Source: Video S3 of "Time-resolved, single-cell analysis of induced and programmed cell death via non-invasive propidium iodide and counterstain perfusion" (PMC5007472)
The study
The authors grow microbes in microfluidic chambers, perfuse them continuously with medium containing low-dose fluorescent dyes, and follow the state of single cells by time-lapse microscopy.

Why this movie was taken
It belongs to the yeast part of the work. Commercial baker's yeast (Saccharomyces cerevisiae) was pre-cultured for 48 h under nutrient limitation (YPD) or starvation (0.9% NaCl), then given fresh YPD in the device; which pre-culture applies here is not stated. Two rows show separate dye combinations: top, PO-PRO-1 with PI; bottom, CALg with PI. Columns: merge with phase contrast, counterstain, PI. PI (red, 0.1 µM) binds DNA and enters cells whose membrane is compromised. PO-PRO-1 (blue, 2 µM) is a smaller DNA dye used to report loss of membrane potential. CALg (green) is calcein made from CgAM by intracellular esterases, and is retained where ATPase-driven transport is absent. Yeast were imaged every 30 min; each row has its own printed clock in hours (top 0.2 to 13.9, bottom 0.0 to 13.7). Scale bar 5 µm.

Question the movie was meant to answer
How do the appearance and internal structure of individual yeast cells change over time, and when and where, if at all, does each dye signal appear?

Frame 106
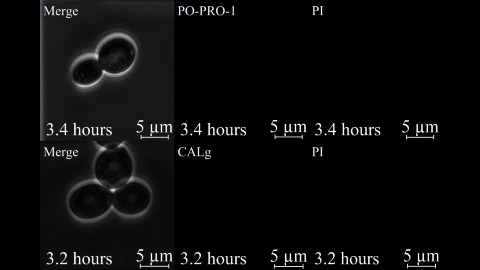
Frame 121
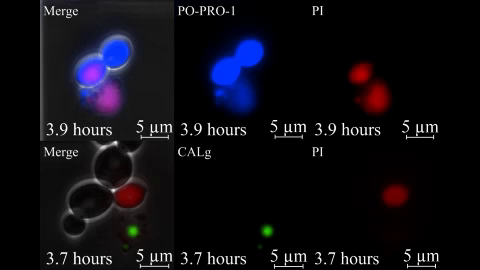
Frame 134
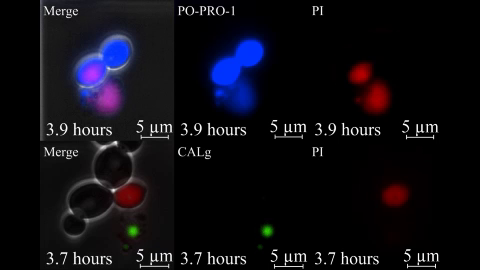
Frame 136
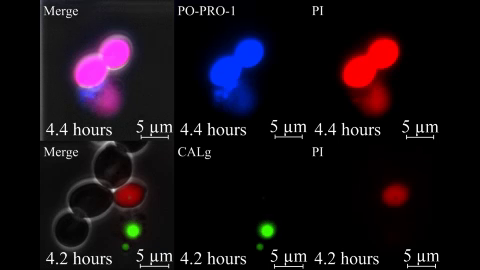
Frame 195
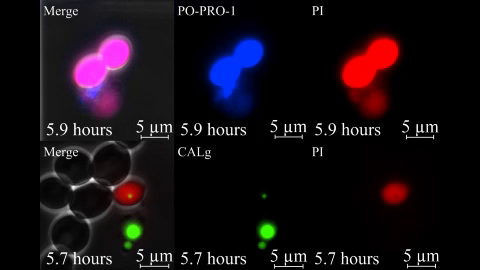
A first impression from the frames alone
Extracellular bodies keep making and holding calcein for about 1.5 h after the parent cell opens. Seen: two round CALg bodies outside the PI-positive cell brighten from 3.7 to about 5.2 h without filling with PI, while intact neighbours stay dark. Inference: they are sealed compartments with active esterase and no effective export, such as an expelled vacuole or a resealed cytoplast. The study's autophagosome label is not tested here, and the larger body is vacuole-sized. They act as natural cell-free reactors, and their contrast with living cells strengthens export as the cause of CALg darkness.

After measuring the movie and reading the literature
Bodies beside one dead yeast keep gaining calcein
Next to one yeast cell that had taken up the death dye, two small round bodies got brighter with calcein for about an hour and a half without visibly filling with that dye, which may mean that sealed remnants of the cell, such as a vacuole, went on working for a while.

What is missing comes first: no dye washout, membrane marker or export test exists here, so the cause of the brightening is open, and everything rests on one cell.

Between 3.2 and 3.7 h this cell becomes PI-positive. In the same image dark granules and two round calcein-bright bodies appear beside it. Release falls between images, so origin from this cell is inferred.

The observation holds for both bodies (2 of 2). From 3.7 to 5.2 h the large one rises at least 4.2-fold, with saturation, and the small one, never saturated, about 11-fold; a mirrored control reads 0-2, excluding halo. PI at both bodies stays near or below the surrounding haze while the corpse fills, but there is no clear dark hole either. Neighbours stay below the display threshold. 'Holding' is short: between 5.7 and 6.2 h the large body loses about 74% and the small about 46%, before any neighbour touches them. A third spot inside the corpse is still rising then, which argues against an exposure change.

The best reading, about even odds, is sealed, esterase-active remnants that loaded from perfused CgAM and then leaked. A vacuole is one candidate. Several measurements speak against certainty. The inner spot brightens at the full PI level of its surroundings, so calcein gain does not require a visibly PI-free compartment. Membrane-free partitioning into lipid or denatured protein, or dequenching of dye loaded earlier, would also fit.

Other movies help only partly. No outside bodies appear in the four others inspected, two of which carry calcein. In Video S4 an aged cell's vacuole gains calcein after PI enters, yet PI over it also rises and it was loaded beforehand; the second S4 cell loses calcein after PI entry. In S5 patches grow, then fade, without excluding PI. Dark living neighbours fit active export but do not test it.

The paper reports these vesicles, their calcein and the PI around their exterior, calling them autophagy vesicles labelled just before death and stable for hours until contact with a bud. Fig. S9c jumps from 3.7 to 6.7 h and omits the peak; Figs 5, 6 and S10 do not show it. What remains new is the rise after PI entry and the fall before contact.

Intact mammalian vesicles are known to convert and retain calcein-AM. This is a modest new case of a known kind, useful mainly as a caution about the 'stable autophagosome' label.

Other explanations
1. Resealed cytoplasmic bleb rather than vacuole: about 20%, inside the 50%. For: round, esterase plausible. Against: would hold RNA, yet no PI if it leaked. Not separable here.
2. Calcein, CgAM or esterase partitioning into lipid or denatured protein without a membrane: about 25%. For: debris nearby, no membrane resolved, the corpse's inner spot brightens at full surrounding PI. Against: most debris granules stay dark; free calcein should wash away in flow; both outer bodies dim sharply together.
3. Compartment loaded before death, later brightening by dequenching, swelling or pH rise: about 18%. For: fitted width grows about 30%; the S4 vacuole was loaded beforehand. Against: no CALg at 3.2 h, though quenched dye would look dark.
4. Autophagosome (the authors' label): about 4%. For: none specific. Against: micron-sized, outside the cell, first seen with rupture debris; no marker.
5. Imaging artefact: about 3%. Against: unsaturated small body, zero mirrored halo, opposite trends within one image, sharp cell outlines.

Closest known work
Nearest overall: PMC5007472 (source, opened), same cell and same two bodies, called stable vesicles. Left as new: their time course only.
Nearest principle: PMC4589801 (opened): calcein-AM is activated and retained in intact extracellular vesicles, lost on permeabilisation. Differs: mammalian, flow cytometry, no dying cell or time course.
PMC4625966 (opened): continuous CAM perfusion of C. glutamicum; lysed cells lose calcein at once.
PMC4802709 (opened): FDA-derived fluorescence rises in damaged or dying rice cells; inside cells.
PMC8289217 (opened): bacterial lysis fragments anneal into vesicles; no esterase assay.
PMC3252328 (opened): extruded Bryopsis protoplasm regains a membrane and regenerates.
PMC11761115 (abstract only): calcein-AM microscopy of vesicles.
Searches 20, 24, 25, 26, 31, 36 found no yeast case; they match only titles and abstracts.

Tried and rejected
Small-body signal as halo (mirrored control 0-2). Saturation as cause of the rise (small body unsaturated). Exposure change at 6.2 h (inner spot rises). Neighbour contact as cause of the dimming (dimming first). PI hole at outer bodies or inner spot: looked for, not found. Body outline from the merge's blue channel: spoiled by compression. Fits from 7.2 h on: invalid, bodies moved. First S4 probe positions misplaced; replaced by tracking. S4 and S5 as clean repeats: rejected, PI rises in or over those compartments. S7: PO-PRO-1 only, cannot test calcein.

